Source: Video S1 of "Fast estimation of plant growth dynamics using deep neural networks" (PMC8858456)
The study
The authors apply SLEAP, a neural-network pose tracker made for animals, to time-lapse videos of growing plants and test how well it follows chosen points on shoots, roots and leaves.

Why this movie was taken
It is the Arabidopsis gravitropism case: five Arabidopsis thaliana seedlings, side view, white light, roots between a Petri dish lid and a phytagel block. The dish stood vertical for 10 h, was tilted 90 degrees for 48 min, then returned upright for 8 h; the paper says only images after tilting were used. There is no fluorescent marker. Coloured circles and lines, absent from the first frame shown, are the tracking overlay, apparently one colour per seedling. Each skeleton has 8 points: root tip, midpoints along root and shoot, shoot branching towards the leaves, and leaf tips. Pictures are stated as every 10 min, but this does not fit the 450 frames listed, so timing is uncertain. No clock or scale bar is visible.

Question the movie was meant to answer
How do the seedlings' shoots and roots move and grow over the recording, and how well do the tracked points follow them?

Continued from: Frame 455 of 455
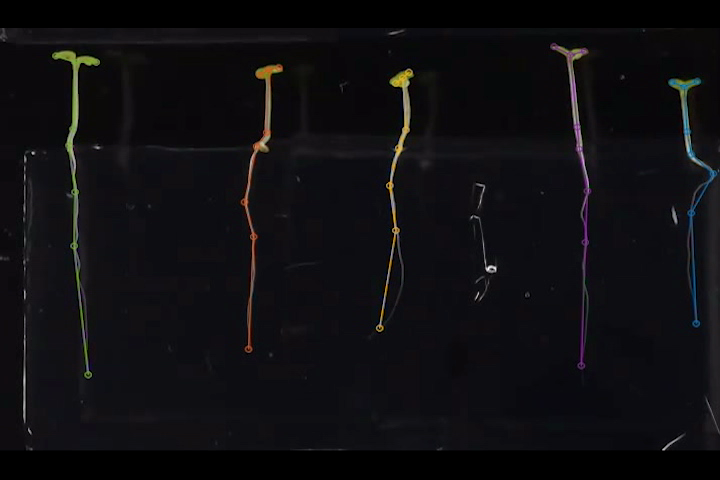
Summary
Each Arabidopsis seedling grows as a two-ended axis. From other work, amyloplasts in the root cap and hypocotyl endodermis sense gravity, and unequal auxin then makes opposite flanks elongate unequally, bending roots down and shoots up. Here, the shoots did most of their steering early. The first hypocotyl rose from a strong lean, mainly between frames 10 and 78, while its basal bend stayed. The second straightened by about frame 53. The third crossed vertical near frame 80, leaned toward the fourth, and returned slowly after about frame 260, faster after 436. The fourth swung off vertical in steps, reached its largest lean near frame 31, and corrected it only slowly, to about 6 degrees. The fifth crossed vertical near frame 30 and swayed repeatedly, rhythmically from about frame 330.

Root tips advanced from the first frame at a fairly steady pace until about frame 290, then at roughly half that pace. Hypocotyl lengthening was fastest before about frame 135, almost stopped between 178 and 293, then resumed in four seedlings. Older root bends stayed fixed, as expected if elongation is confined near the tip. Four roots kept mostly downward headings; the third swept toward the second seedling. No dish rotation or sharp root hook was seen.

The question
Partly answered. The movie shows individual shoot reorientation, swaying and lengthening, and gradual root descent. The different swing directions argue against one shared turning response. The tilt is not visible, so these movements cannot be assigned to recovery from it.

Tracking follows four root tips plausibly once the overlay is complete, with small jitter. It is weakest for the third root: its tip point starts above the visible end (frame 135), jumps near frame 325, and is left behind by the faint tip from about frame 407. Straight links cut across root curves, and shoot midpoints near the hypocotyl base miss upper bending. The overlay appears only from about frame 119, so tracking of the largest shoot swings cannot be judged. Outside the overlay's fade-in most images are shown for two frames, and with uncertain timing and no scale, absolute rates cannot be given.

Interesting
1. The third root grows increasingly obliquely toward the second seedling, while the others descend more directly. Touch or surface skewing may outweigh gravity correction. I am confident of the sweep, because faint root continues it beyond the tracked point, but not of the cause. Brighter root imaging, different gel stiffness and a starchless *pgm* mutant would test this.

2. The fifth hypocotyl sways about once every 20 to 28 frames between frames 340 and 455, while its neighbours do not. This fits circumnutation. I am confident of the rhythm, less so of why only this shoot shows it late. Time-stamped imaging from two sides, with *pgm* and *phot1 phot2* mutants, would show whether gravity or light sustains it.

3. After about frame 290 the roots slow while the hypocotyls lengthen again, and the fourth and fifth seedlings' cotyledons lift into a V at about the same time. A daily rhythm could link these, or the roots may meet poorer conditions. I am fairly sure of the shift, since the two ends change in opposite directions, but not of the cause. Several days of time-stamped imaging, with clock mutants, would test it.

